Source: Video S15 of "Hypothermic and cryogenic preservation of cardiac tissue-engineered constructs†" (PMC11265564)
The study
The authors store engineered human heart tissue for three days, cold at 4 °C or frozen, then rewarm it and test cell survival and function. The constructs hold about 90% human iPSC-derived cardiomyocytes and 10% human fetal cardiac fibroblasts in a gelatin-collagen hydrogel, supported by a hexagonal polycaprolactone fibre scaffold (side length 400 µm).

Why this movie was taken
It belongs to a set of three calcium recordings: unpreserved control, HypoThermosol (HTS) storage at 4 °C, and fast freezing. This one is probably the HTS construct; the fast-frozen one cannot be excluded. Green is Cal-520, a dye that brightens when calcium inside cells rises; it does not distinguish cell types. Single panel, Leica Thunder microscope. The list labels it D7+4; the methods give imaging three days after rewarming (D7+3). Recordings are stated to last 30 s; the file has 900 frames, only about 346 distinct, so repeated frames are not pauses. No scale bar or clock is visible.

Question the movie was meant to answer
After storage and rewarming, do calcium signals occur in the construct, and if so where, how often, and how are they related between regions?

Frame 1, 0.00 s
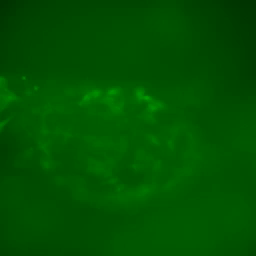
This is engineered heart tissue, mostly human iPSC-derived cardiomyocytes with some fetal cardiac fibroblasts, growing in a gelatin-collagen gel held by a hexagonal polycaprolactone mesh. In a working cardiomyocyte, each action potential admits calcium through L-type channels, triggering release from the sarcoplasmic reticulum. The rise drives contraction, then SERCA and the sodium-calcium exchanger clear it. Gap junctions pass the excitation on, so well-connected cells fire nearly together, whereas damaged or isolated groups fire independently or stay silent. Cold slows ion pumps and can load cells with sodium and calcium, and rewarming adds oxidative stress. The recording therefore asks whether pacemaking, calcium cycling and coupling survived storage, probably in HypoThermosol at 4 °C.

The cells appear joined in a rounded, patchy network, probably filling one scaffold compartment, with darker gaps that may be cell-poor gel or lie out of focus. Cal-520 is uneven: strongest in clusters along one margin and in a separate group beyond the network, faint elsewhere. One frame cannot tell whether the bright clusters are mid-transient, hold chronically high calcium after injury, or simply contain more dye or more cells. The dim majority fits resting calcium, but also poor loading. Only change over time will separate these.

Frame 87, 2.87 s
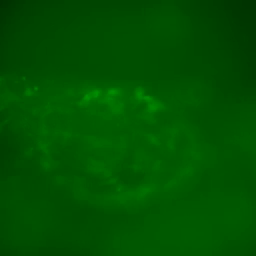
Calcium is cycling in at least some cells, and neighbouring groups are out of step. The group outside the network at the far edge was caught high: its Cal-520 signal falls mostly within the first second and stays low, as expected when SERCA and the sodium-calcium exchanger clear a transient, although its rise was not recorded. As it fades, a cell cluster between it and the network brightens by about 1 s and stays raised for nearly 2 s, dimming slightly by the end. A tiny spot beside it dims, recovers to a peak near 1.9 s, then dims again, suggesting its own rhythm.

These mismatched timings argue against one shared beat here, probably reflecting weak gap-junction coupling. The prolonged rise could mean slow calcium removal, closely spaced firing or a fibroblast signal.

The bright margin clusters barely change, so they were not mid-transient; sustained calcium or heavy dye loading remains possible. The rest of the network shows no clear transient.

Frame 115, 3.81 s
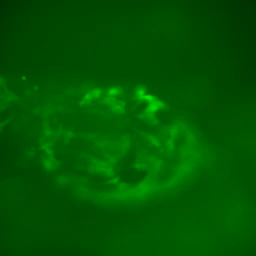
The network fires one shared calcium transient. At 2.87 s its cells are near rest; by 3.07 s Cal-520 is high across the rim, interior strands and margin clusters. The excitation has an order: an out-of-focus group beyond the opposite side is nearly full when the rim nearest the far-edge group is only half raised, and the far-edge group follows about 0.1 s after the network. This fits an action potential spreading through gap junctions from the opposite side and triggering sarcoplasmic reticulum release, although its exact start is not resolved.

Calcium stays high until about 3.6 s and has only begun to fall by 3.81 s, perhaps because of a long action potential, slow SERCA uptake or dye buffering. The near rim meanwhile moves inward by roughly 1% of the network's width, as expected if the raised calcium drives contraction.

The margin clusters are responsive, making purely chronic calcium overload unlikely, and my suggestion of weak coupling was too broad. The small cluster beside the far-edge group still stands apart, fading while both remain raised, and the tiny spot rises only at about 3.65 s.

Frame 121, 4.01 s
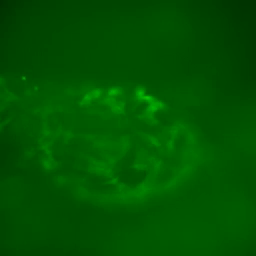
The network is now clearing its shared calcium load. Cal-520 falls over about 0.2 s across the rim, the interior strands and the margin clusters, and the far-edge group dims with them. No region clearly leads, so the cells probably repolarise at nearly the same time, as expected if gap junctions link them. With L-type channels closing and release ending, SERCA probably returns most of the calcium to the sarcoplasmic reticulum while the sodium-calcium exchanger exports some. The near rim begins to ease back outward as calcium falls, so the myofilaments are probably relaxing.

After a long high phase, this prompt drop makes badly impaired uptake less likely and favours a long action potential or dye saturation. The strands remain visible, so recovery may be incomplete. The margin clusters fall yet stay brightest, which fits heavier dye loading or more cells, though raised resting calcium remains possible. The tiny spot near the far-edge group stays bright through the decline, so it still does not follow the shared transient.

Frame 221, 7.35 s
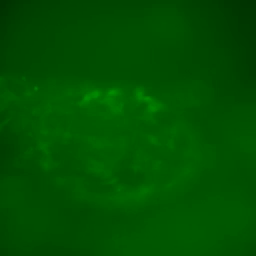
The network completes its recovery and rests, while the far-edge group fires a second time without it. The group and its thin strand dip by about 4.4 s, rise sharply at about 4.6 s and fall again at about 5.3 s, roughly 1.6 s after the network's rise. Cal-520 in the rim, interior strands and margin clusters only keeps falling, reaching a low level by about 5.1 to 5.7 s. The network may still have been refractory, or the group may supply too little current across a weak junction.

The group's second transient lasts about 0.7 s at half height against about 0.95 s in the network, so its calcium cycle seems briefer by itself. No shared beat follows by 7.35 s, more than 4 s after the last rise, so the network's pacemaking cells fire slowly.

The margin clusters stay brightest even at rest, which still fits heavy dye loading or moderately raised calcium. Beside the far-edge group, the small cluster is raised from about 4.3 to 5.9 s and the tiny spot from about 5.5 to 6.4 s, so each keeps its own timing and neither triggers the network.

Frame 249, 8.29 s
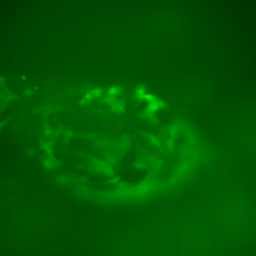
The network fires a second shared calcium transient, so the first was part of repeated activity. About 4.6 s separates the two steep rises, roughly 13 per minute if this continues, which is slow but probably spontaneous, as no pacing is described. Cal-520 climbs through the rim, interior strands and margin clusters between about 7.4 and 7.65 s, stays high to about 8.1 s and dims slightly by 8.29 s. The same regions respond again, supporting gap-junction coupling and refilled sarcoplasmic reticulum stores.

The order also repeats. The out-of-focus group beyond the opposite side rises first, then the rim beside it, then the near rim; the far-edge group starts at about 7.55 s, some 0.1 s after the network. This supports excitation entering from the opposite side and reaching the far-edge group last, across a small delay that a weak junction could cause.

The near rim again moves inward while calcium is high, so the beat probably drives contraction. The tiny spot and the small cluster rise together at about 7.85 s, some 0.3 s after the beat, though earlier they fired apart from it.

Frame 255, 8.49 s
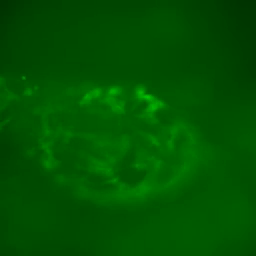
The network enters the clearance phase of its second transient, and the timing closely repeats the first. Cal-520 falls through the rim, interior strands and margin clusters together by 8.49 s, again roughly 0.9 to 1 s after the steep rise. A repeatable duration suggests that the cells repolarise on a regular schedule, after which SERCA and the sodium-calcium exchanger probably remove calcium faster than it enters. Recovery is still partial, since the rim and strands stay visible.

The far-edge group falls at the same moment although it rose about 0.1 s later, so its high phase is a little shorter. Its lone firing near 4.6 s was shorter still, which favours naturally brief action potentials in these cells; current drawn toward the recovering network could add to this but is not needed. The small cluster between the two regions does not join the decline, so it still follows its own timing.

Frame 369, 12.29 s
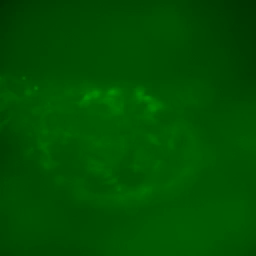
The network finishes clearing its second transient and then rests, while the far-edge group again fires a second time without it. After dipping at about 8.8 s, the group and its thin strand rise at about 9.05 s and fall at about 9.8 s, some 1.5 s after the network's steep rise, as after the first beat. Cal-520 in the rim, strands and margin clusters keeps falling, mostly by 9.12 s and near its low level by 9.76 s, so the group does not recruit them. A network beat may leave these cells prone to one extra firing, for example by resetting their pacemaker or through late calcium release, while the network is still refractory or too weakly driven.

No third shared transient appears by 12.29 s, about 4.8 s after the last steep rise, slightly longer than the first interval, so spontaneous firing is slow and perhaps not strictly regular. Recovery matches the first beat, so calcium removal is reproducible.

Nearby, the tiny spot is raised from about 10.3 to 11.2 s and the small cluster from about 10.4 to 11.8 s. Local calcium cycling continues while both the network and the far-edge group are quiet.

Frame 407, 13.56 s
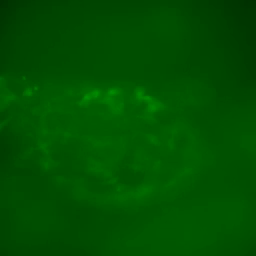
The far-edge group begins to fire while the network is still at rest. Its Cal-520 signal is low until about 13.5 s and is part-way up at 13.56 s, with no matching rise in the rim, strands or margin clusters. Its two earlier lone firings came about 1.5 s after a network beat and could have been after-effects of it. This one comes about 6 s after, so neither an after-effect nor delayed conduction from the network explains it. The group probably has its own pacemaker or an input from outside the field.

Beside it, the tiny spot is raised from about 12.3 to 13.2 s, and the small cluster brightens at about 13.2 s, some 0.4 s before the group. The cluster also rose shortly before the group fired near 4.6 s, so excitation may pass between them. Its rise at about 10.4 s led to no such firing, however, so coincidence is equally plausible.

The network has now gone about 6 s since its last steep rise, against 4.6 s before, so its firing is late. Its pacemaking cells may depolarise unsteadily.

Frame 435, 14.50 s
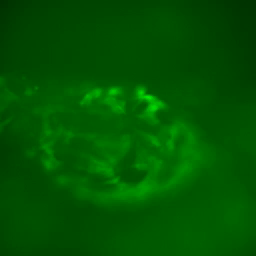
The network fires its third shared calcium transient, about 6.2 s after the second steep rise against roughly 4.6 s before, so the rhythm is slow and not strictly regular. Cal-520 rises between 13.63 and 13.86 s, stays high and has begun to fall by 14.50 s, so the excitation still triggers a repeatable release and a similarly long high phase.

The far-edge group leads this time, by about 0.1 s, and the near rim rises slightly before the opposite rim and the out-of-focus group beyond it. This reverses the order of the first two beats, in which the opposite side led. Excitation therefore probably entered from the far-edge side and crossed the network in under about 0.1 s, so the leading pacemaker can shift. A driver outside the field that reached the group first remains possible. The group also dims earlier, by about 14.45 s, consistent with its earlier start and briefer transient.

The near rim moves inward during the high phase, as in the earlier beats, probably reflecting contraction.

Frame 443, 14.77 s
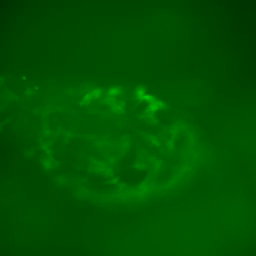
The network is clearing its third calcium transient. Cal-520 falls through the rim, interior strands and margin clusters together between 14.50 and 14.77 s, about 0.9 to 1.1 s after the steep rise, much as in the earlier beats. The longer rest before this beat therefore did not obviously change how long calcium stayed high. In other cardiomyocytes, action potential duration often levels off at slow rates, which would fit. SERCA and the sodium-calcium exchanger are probably again outpacing entry and release, although the strands are still above rest.

The rim nearest the far-edge group eases slightly outward as calcium falls, reversing its earlier inward shift. This supports contraction followed by relaxation, though passive movement with neighbouring tissue is possible.

Beside the far-edge group, one tiny spot brightens sharply between 14.67 and 14.77 s while the network declines. Its abrupt onset suggests store release in an excitable but poorly coupled cell more than a slow fibroblast signal.

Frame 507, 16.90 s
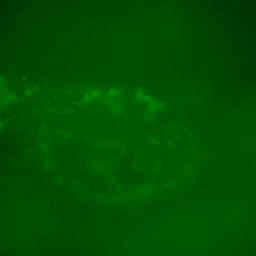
The network finishes clearing its third transient and rests, while the far-edge group fires twice. Cal-520 in the rim, strands and margin clusters falls mostly by 15.13 s and is near its low level by about 15.5 to 15.8 s, so SERCA and the sodium-calcium exchanger probably restore resting calcium at much the same pace each beat.

The group and its thin strand rise at about 15.25 s and fall at about 16.0 s, again some 1.5 s after the network's steep rise and again without recruiting it. They then fire once more at about 16.8 s and are high at 16.90 s. Spacing near 1.5 s over three successive firings suggests that these cells can cycle at that rate. The network is still low at 16.90 s; because it has now rested about 3 s, its response will test whether refractoriness blocked the earlier firing.

The small cluster beside the group rises at about 16.35 s, before the second of these firings, but was low before the first, so it is not a necessary trigger. The tiny spot that flared at 14.77 s fades from about 15.5 s, without recruiting the network.

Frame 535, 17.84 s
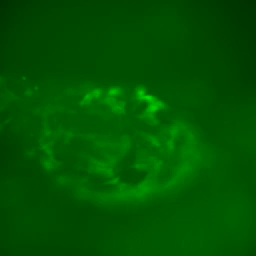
The far-edge firing is followed by the network's fourth shared transient, as expected if that group can trigger beats. The far-edge cells lead by about 0.15 s: they are already high at 16.90 s while the network is near rest, and by 16.97 s Cal-520 has risen across the rim, strands and margin clusters. The near rim no longer lags the opposite side as it did in the first two beats, which again fits excitation arriving from the far-edge side. A shared driver outside the field remains possible.

Recruitment depends on timing. The group's firings near 4.6, 9.05 and 15.25 s, each about 1.5 s after a network rise, failed; the two followed by beats came about 3 and 6 s after one. This is what network refractoriness would predict, although chance remains possible with so few cases.

This beat comes only about 3.2 s after the third, yet the network stays high to about 17.67 s and is falling by 17.84 s, suggesting that this shorter rest allows sarcoplasmic reticulum stores to refill enough for a strong release. The far-edge group dims earlier and is low by 17.84 s.

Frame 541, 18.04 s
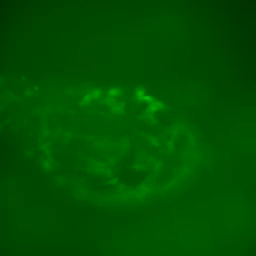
The network is clearing its fourth transient. Cal-520 falls together through the rim, interior strands and margin clusters by 18.04 s, about 1 s after the steep rise, with no region clearly leading. This matches the earlier beats even though the intervals before them ranged from about 3.2 to 6.2 s. Over that range, repolarisation and calcium removal therefore seem to depend little on the interval. The irregularity more likely lies in what starts each beat than in how the network carries it out. SERCA and the sodium-calcium exchanger probably again outpace entry and release, but the strands remain visible, so recovery is incomplete.

The far-edge group is already low and changes little, so the network's late calcium fall has no matching fall there. Beside it, one tiny spot fades while its neighbour and the small cluster stay visible, so these cells still do not share the network's decline.

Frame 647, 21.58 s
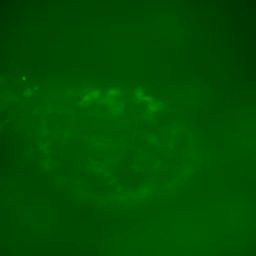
The network completes recovery from its fourth transient and rests, while the far-edge cells fire again without recruiting it. Cal-520 in the rim, strands and margin clusters falls mostly by 18.64 s and changes little afterwards, so SERCA and the sodium-calcium exchanger probably restore resting calcium about as quickly as before. No fifth shared transient appears by 21.58 s, about 4.6 s after the last steep rise.

The far-edge group and its thin strand rise at about 18.5 s and fall at about 19.25 s, then stay low. An extra firing has thus followed all four beats, each about 1.5 to 1.65 s after the network's rise, and none has recruited it. Such a fixed delay suggests that the beat itself sets up the extra firing. Residual refractoriness would explain its failure to spread, but so would a weak junction supplying too little current.

Beside the group, the tiny spot flares from about 19.3 to 20.2 s and again from about 21.2 s, consistent with repeated store release in a poorly coupled cell. The small cluster also cycles, rising at about 19.1 and 21.55 s. None of these is accompanied by a network rise here.

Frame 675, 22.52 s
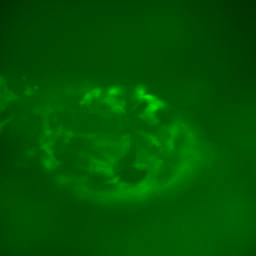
The network fires its fifth shared transient, about 4.8 s after the fourth, this time without the far-edge group leading. Cal-520 rises across the rim, strands and margin clusters between 21.65 and 21.85 s, stays high to about 22.35 s and is easing by 22.52 s. The out-of-focus group beyond the opposite side and the rim beside it rise first, the near rim slightly later, and the far-edge group last, less than 0.1 s behind. The network can therefore start beats without that group firing first, probably from pacemaking cells toward the opposite side or beyond it.

This is the order of the first two beats. The short, repeated delay favours conduction from the network to the group more than two independent rhythms.

The tiny spot was already flaring before this beat and the small cluster rose just ahead of it, but their earlier firings recruited nothing, so coincidence is likelier than a trigger.

The near rim moves inward and the dark gap near the lower rim widens slightly during the high phase, probably because surrounding cells contract.

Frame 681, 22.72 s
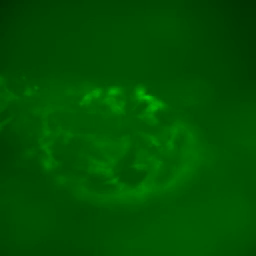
The network is clearing its fifth calcium transient, on much the same schedule as before. Cal-520 falls together through the rim, interior strands and margin clusters by about 22.7 s, roughly 1 s after the steep rise. The far-edge group did not lead this beat, yet the high phase lasts about as long as in beats it preceded. How long calcium stays high therefore seems to be set by the network's own repolarisation and calcium handling, whatever starts the beat. The strands are still visible, so SERCA and the sodium-calcium exchanger probably have more calcium to remove.

The far-edge group dims at the same time, after a high phase of nearly 0.9 s, only slightly shorter than the network's. A beat that reaches it from the network thus produces an ordinary transient there, with no need for the network to cut it short.

The near rim starts to ease back outward, as expected when contraction gives way to relaxation. The dark gap near the lower rim does not clearly narrow as calcium falls, so its link to contraction remains unconfirmed.

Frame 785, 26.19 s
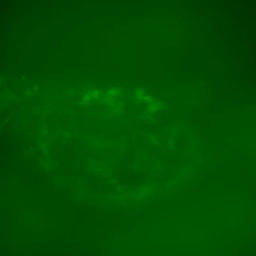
The network finishes clearing its fifth transient and rests, while cells beside it keep firing. Cal-520 falls mostly by 23.29 s and is near its low level by about 23.9 to 24.5 s across the rim, strands and margin clusters, so SERCA and the sodium-calcium exchanger probably restore resting calcium as reproducibly as before. No sixth shared transient appears by 26.19 s, about 4.5 s after the last steep rise.

The far-edge group and its thin strand rise at about 23.3 s and fall at about 24.0 s, without recruiting the network, then stay low to 26.19 s. One such extra firing has followed every beat so far, 1.5 to 1.65 s after the network's rise, so chance is unlikely. A free-running pacemaker with that period should have fired again by now. A single after-firing set up by the beat, for example late sarcoplasmic reticulum release or excitation returning by another route, fits better here.

The tiny spot flares from about 23.2 and 25.1 s, after about 19.3 and 21.2 s, suggesting its own cycle of about 2 s. The network follows neither new flare.

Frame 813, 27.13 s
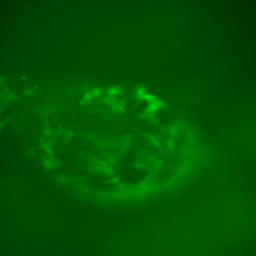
The network fires its sixth shared transient, about 4.6 s after the fifth, again without the far-edge group leading. Cal-520 rises through the rim, interior strands and margin clusters from about 26.25 to 26.5 s, stays high to about 26.96 s and is easing by 27.13 s. The out-of-focus group beyond the opposite side leads by about 0.1 s, and the far-edge cells and their thin strand rise last, by about 26.4 s. Excitation therefore probably crosses from the opposite side to the far-edge group with little delay, so their junction conducts well enough when the network leads.

Five of the six beats fit one spacing of about 4.7 s; only the third is out of place, roughly 1.5 s late. The third and fourth are also the only ones that the far-edge group led. The fourth may also have been due from the network's own pacemaker, although a clock not reset by the third beat would need protection from it, so chance remains possible.

The tiny spot flares at about 27.1 s, again out of step.

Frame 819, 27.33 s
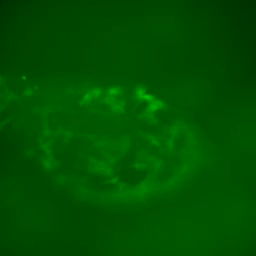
The network is clearing its sixth transient, and the far-edge group falls with it. Cal-520 dims through the rim, interior strands and margin clusters between 27.13 and 27.33 s, about 0.9 to 1 s after the steep rise, with no region clearly leading. Six beats with similar high phases and prompt falls show no obvious fatigue in repolarisation or in calcium removal, probably by SERCA and the sodium-calcium exchanger. The strands are still visible, so clearance is incomplete.

The far-edge group dims about 0.8 s after its rise, close to its duration in every earlier beat, whether it led or followed. Its lone firings are about as short, at 0.7 to 0.8 s. A naturally brief transient therefore explains its early decline better than current drawn off by the recovering network. The near rim again eases back outward as calcium falls, consistent with relaxation.

The tiny spot brightens slightly and the small cluster stays raised while the network declines, so neither shares its recovery.

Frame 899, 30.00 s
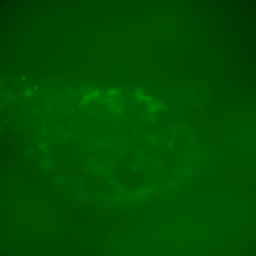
The network clears its sixth transient and rests to the end of the recording. Cal-520 falls mostly by 27.76 s and is near its low level by about 28.2 to 28.7 s, so SERCA and the sodium-calcium exchanger probably restore resting calcium as in earlier beats. At a spacing of about 4.7 s the next beat would come near 31 s, so its absence is expected.

The far-edge group and its thin strand dip by 27.76 s, rise again at about 27.9 s and fall at about 28.65 s, without recruiting the network. All six beats have now been followed by such an extra firing about 1.5 to 1.65 s after the network's rise, so the beat almost certainly sets it up, whether by late calcium release, a reset pacemaker or excitation returning by another path. The tiny spot fades from about 28.0 s and flares again by 29.10 s, keeping roughly its own 2 s cycle.

Six shared beats in 30 s show that slow pacemaking, calcium cycling and coupling across the network are present, with cells beside it only partly tied to its rhythm. One field cannot show whether storage caused the slowness.

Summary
The construct behaves as one coupled cardiomyocyte network with partly linked neighbours. Pacemaking cells probably start an action potential, gap junctions spread it, and the sarcoplasmic reticulum releases calcium. SERCA and the sodium-calcium exchanger then probably clear it.

Cal-520 shows six shared transients, with steep rises near 2.9, 7.5, 13.75, 16.95, 21.7 and 26.35 s. Each rises within about 0.2 to 0.3 s, lasts about 0.95 s at half height and is close to rest about 2 s after its rise. Five beats fit a spacing of about 4.7 s; the third comes about 1.5 s late. Duration is stable; amplitude slips by less than about 10%, alongside a falling baseline that suggests dye fading. The rim nearest the far-edge group moves inward in every beat and returns as calcium falls, probably contraction and relaxation.

The far-edge group fires with every beat. It follows by up to about 0.1 s in the first, second, fifth and sixth, and leads by 0.1 to 0.15 s in the third and fourth. It also fires once more, alone, 1.5 to 1.65 s after each network rise. A tiny spot and a small cluster keep other timings.

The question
Calcium signals do occur: across the network's rim, strands and margin clusters, six times in 30 s, about 12 per minute. Comparing rest (0.00, 30.00 s) with the raised state (8.29, 22.52 s) shows this clearly. Network regions rise and fall nearly together. The order is just resolved: the side opposite the far-edge group, with an out-of-focus group beyond it, rises first in four beats, and the far-edge group first in the other two (13.56 and 16.90 s). The group's lone firings, near 4.6 or 18.5 s for example, do not recruit the network.

The movie answers where and how often clearly for this field, and largely answers how regions are related, although the starting sites are not seen. The companion recording that is probably the control beats 14 times in 30 s, about every 2.2 s, with its sampled regions in step. In the one that is probably fast-frozen, sampled sites keep separate rhythms, mostly every 2 to 3 s. This field is slower than the first and more unified than the second, but one recording each cannot establish an effect of preservation, and the treatment, probably HTS, is not certain. Survival is not measured; silent areas may be unloaded or out of focus.

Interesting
1. The leading side switches. Four beats start toward the opposite side and two from the far-edge group. This could mean two pacemakers joined through the network, or unseen drivers. I am confident of the order, although the delays are only one or two frame intervals, and less sure of the cause. Elsewhere, reduced coupling helped small pacemaker spheroids drive neighbouring heart cells (PMC6864514). Wider, faster voltage or calcium mapping, then cutting the bridge or blocking gap junctions, would test it.

2. The far-edge group fires again 1.5 to 1.65 s after all six beats, yet the network does not follow. The two firings that led network beats came about 3 and 6 s after the previous beat, so the network was probably refractory at the shorter delay. The extra firing may be an after-firing from late store release, a reset pacemaker or returning excitation; delayed afterdepolarisations are known in iPSC-derived cardiomyocytes with a ryanodine-receptor mutation (PMC3433449). I am confident of the timing, not of the mechanism. Pacing the network at varied intervals, with and without ryanodine-receptor block, would test this.

3. The tiny spot flares about every 2.1 s and the small cluster about every 2.8 s throughout, with no fixed relation to the network. They may be isolated cardiomyocytes with spontaneous store release, injured cells or fibroblasts. I am fairly sure they are independent of the network, unsure of their identity. Troponin and vimentin staining afterwards, and ryanodine-receptor block during imaging, would help.

